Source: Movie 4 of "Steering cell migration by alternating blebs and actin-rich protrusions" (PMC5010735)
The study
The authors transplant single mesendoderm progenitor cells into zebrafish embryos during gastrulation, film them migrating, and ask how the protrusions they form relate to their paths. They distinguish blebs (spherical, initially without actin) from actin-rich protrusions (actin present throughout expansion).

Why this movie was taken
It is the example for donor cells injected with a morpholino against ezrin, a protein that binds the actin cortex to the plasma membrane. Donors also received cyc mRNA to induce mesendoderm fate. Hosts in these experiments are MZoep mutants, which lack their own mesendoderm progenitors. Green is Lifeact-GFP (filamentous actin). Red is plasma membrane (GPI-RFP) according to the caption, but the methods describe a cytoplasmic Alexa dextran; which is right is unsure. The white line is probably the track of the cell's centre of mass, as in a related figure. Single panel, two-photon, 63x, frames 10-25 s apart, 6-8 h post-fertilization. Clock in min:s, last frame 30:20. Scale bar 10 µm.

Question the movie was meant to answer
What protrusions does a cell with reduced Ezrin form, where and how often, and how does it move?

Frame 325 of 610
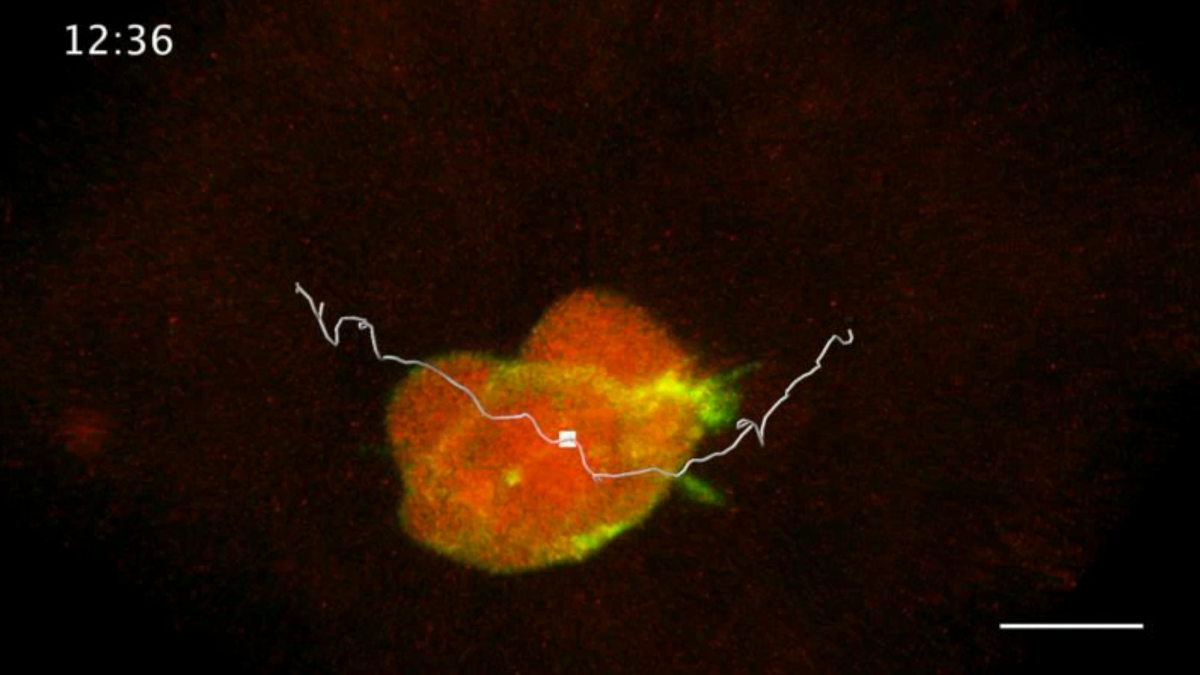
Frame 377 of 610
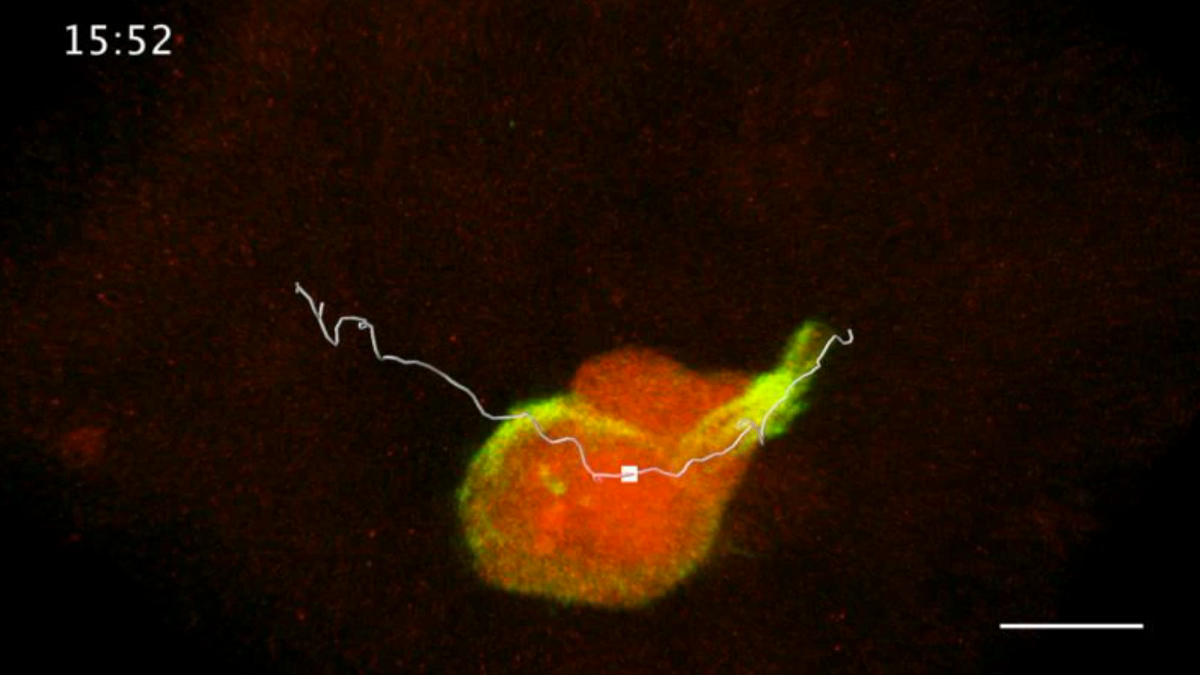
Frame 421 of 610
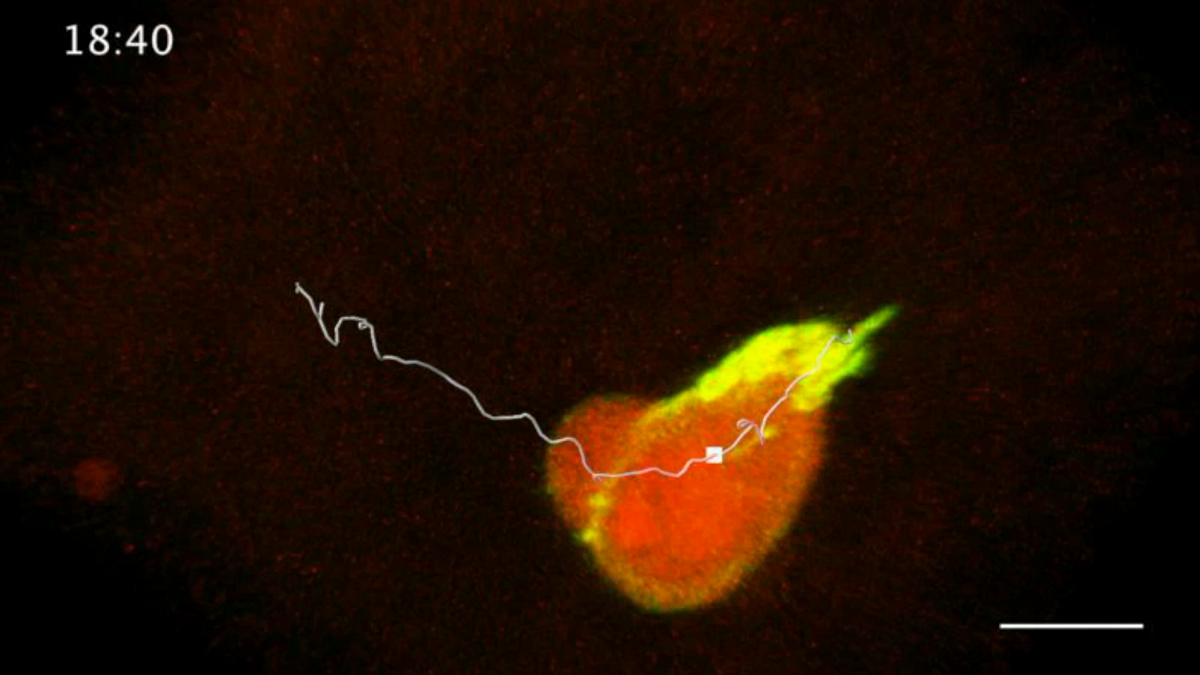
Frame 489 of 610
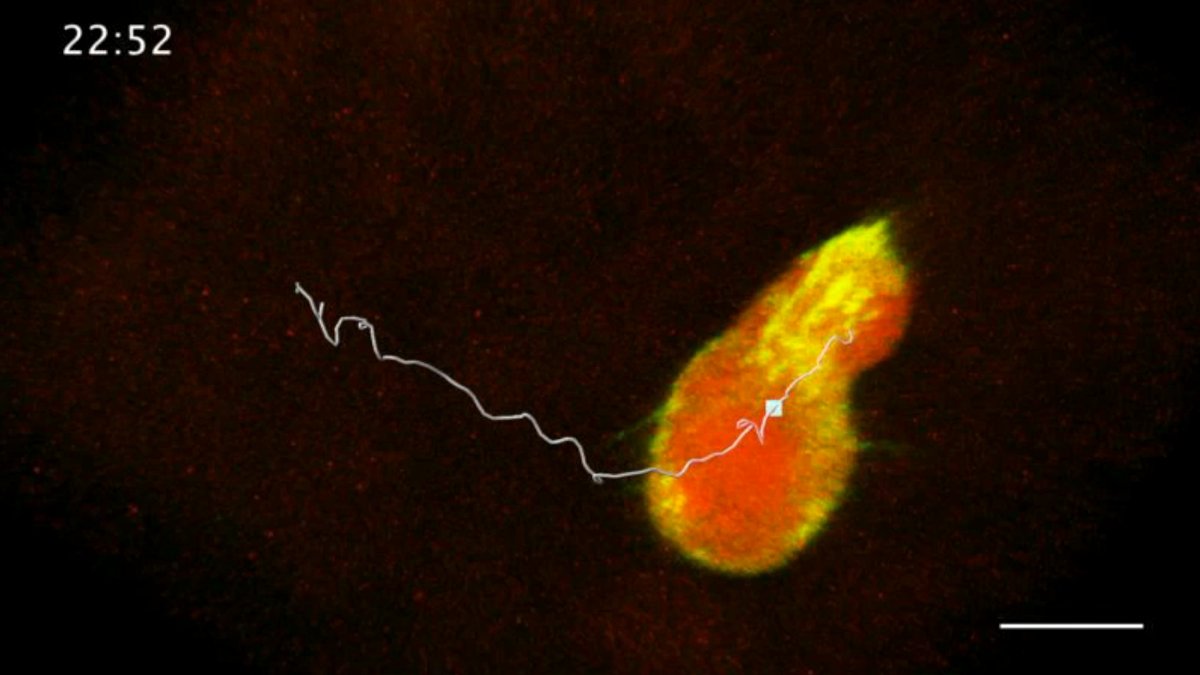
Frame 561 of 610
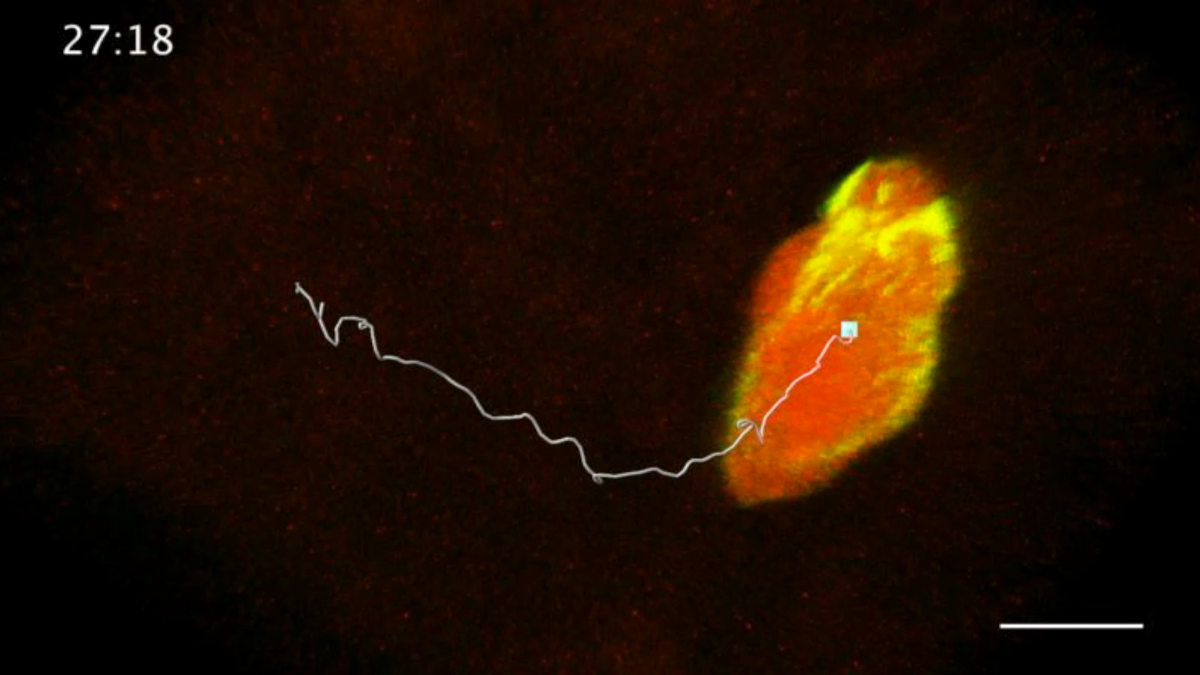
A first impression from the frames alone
A bare-membrane zone appears to circle the cell. Frames and notes: between 19:08 and 21:42 actin-poor bulges appear in order beside the front, along the flank, at the rear and on the far flank, with Lifeact lining the sites left behind. Shorter runs occur in both directions earlier (for example 00:42-01:24, 02:06-02:48, 17:30-18:40). Known: circus-movement blebs occur in other embryonic cells. Inference: detachment may spread ahead of a rebuilding cortex, the refractory lined zone keeping it moving one way. Reversals between episodes suggest no fixed chirality.

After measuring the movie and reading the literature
One bulge walks partway around a cell
In the one zebrafish cell with reduced Ezrin that was filmed, one of 11 tracked actin-poor patches moved nearly halfway around the cell edge in about two minutes, and new bulges often opened next to the one seen 14 seconds earlier.

A bleb forms where plasma membrane lifts off the actin cortex; a new cortex then assembles under it. The question is whether, in this Ezrin-reduced cell, bare patches appear at scattered places or travel along the edge.

What cannot be settled comes first. Only one ezrin-morphant cell was filmed, and the cells in the other four movies bleb too little for comparison, so any role of Ezrin is untested. Tests of whether long runs exceed chance came out negative (p=0.13 to 0.83).

After repeats are removed the film has 131 time points, 14 s apart. I segmented the cell, mapped Lifeact relative to red along the rim and listed each actin-poor advance. One of 11 tracked patches travels: it opens on the left flank at 19:50, passes the rear and reaches the far flank at 21:42, about 160 degrees in 112 s. Both margins move the same way, so it is not merely widening, though at the strictest threshold its pieces only abut. Lifeact returns to each sector in about 42 s, as in this cell's other blebs. The actin-rich front stays put, which excludes cell rotation. The run does not circle the cell: the bulge beside the front is separate, and another unconnected bulge opens during the run. The other 10 patches shift by 50 degrees or less.

Across the film one local rule exceeds chance. At 14 s the next advance lies beside the last one about twice as often as shuffled, even after continuations are merged, and more often than if healed zones simply could not bleb. At 28 s this excess is gone, so part of it may be single bulges widening. Steps keep direction 29 times and reverse 4 times, but a wide refractory zone alone gives that. Runs go both ways.

The best reading is one partial circus movement among ordinary blebs: detachment spreads at one margin while cortex rebuilds at the other. Detachment itself is inferred, since the red label is probably cytoplasmic.

The paper counts blebs, measures their size and pools their angles; its software removes blebs detected in more than one image. A still resembling this episode is in Fig. 3a, marked only as a bleb. Fig. 5 and Fig. S2 were not opened. Circus movements are classical in embryonic cells (established knowledge, not verified here), so this is a single new case of a known kind.

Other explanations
1. Bulges that only widen within 14-28 s (or cytoplasm moving between lobes). FOR: neighbour excess at 14 s but not 28 s; two lobes coexist at 20:18; merging by 25 deg may not remove all widening. AGAINST: in the main run the trailing margin moves and is re-lined. About 20% for the neighbour excess.
2. Independent blebs whose order is chance. FOR: chain length and patch drift not beyond shuffles; unconnected bulge at 20:46. AGAINST: 14 s neighbour excess and overlap between images. About 15% as sole account; certainly part of the activity.
3. Refractory exclusion alone. FOR: a wide zone reproduces the direction fraction. AGAINST: not the adjacent-step excess. About 8%.
4. Artefact (cell rotation, drift, overlay, bleaching, repeats). AGAINST: repeats removed, overlay masked, front and bright rear spot stay in place while the patch passes. About 2%.

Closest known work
Nearest paper opened: PMC5010735 (source; opened in part). Same cells and perturbation; it reports frequency, size and orientation. Left as new: the space-time order in one cell, 1 run of about 160 deg.
PMC5709380 (opened for passages): a model in which adhesion failure 'propagates' above a threshold and enlarges the bleb. Same: spreading detachment. Differs: no moving bulge with re-lining behind it in the passages read.
PMC9337749 (bleb review, opened for passages): no match for 'circus' or 'propagat'.
Not opened, search hits only: PMC2994655 (the group's earlier paper on membrane-cortex attachment in these progenitors; whether it mentions travelling blebs is unchecked), PMC5532237 (blebs from concave regions in Dictyostelium), PMC4328143 (stable-bleb migration in zebrafish).
Established knowledge, not verified here: circus movements are classical in dissociated amphibian and teleost embryonic cells. Searches in checks gave no open paper reporting them with an actin marker in ezrin-depleted cells in the embryo.

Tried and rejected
Longest chain against shuffled and refractory nulls: not significant. Patch drift against shuffled stamps: p=0.13, count p=0.83. Neighbour excess at 28 s: none, p=0.69; pooled 14-42 s p=0.16. Edge-advance correlation: peak at +20 deg at 14 s, nothing above null at 28 s, opposite side at 56 s. Whole-movie Lifeact drift: none outside the run. Direction-keeping as independent evidence of a wave: withdrawn; a 60 deg refractory zone gives it (p=0.32), and in merged data the fraction is not beyond refractory nulls (12 same, 2 opposite; p 0.10-0.45). Fixed handedness: weak counter-clockwise excess (p=0.07 at 14 s; 0.01-0.02 pooled), both directions occur; not claimed. Comparison with controls: too few blebs. No multiple-testing correction was made.

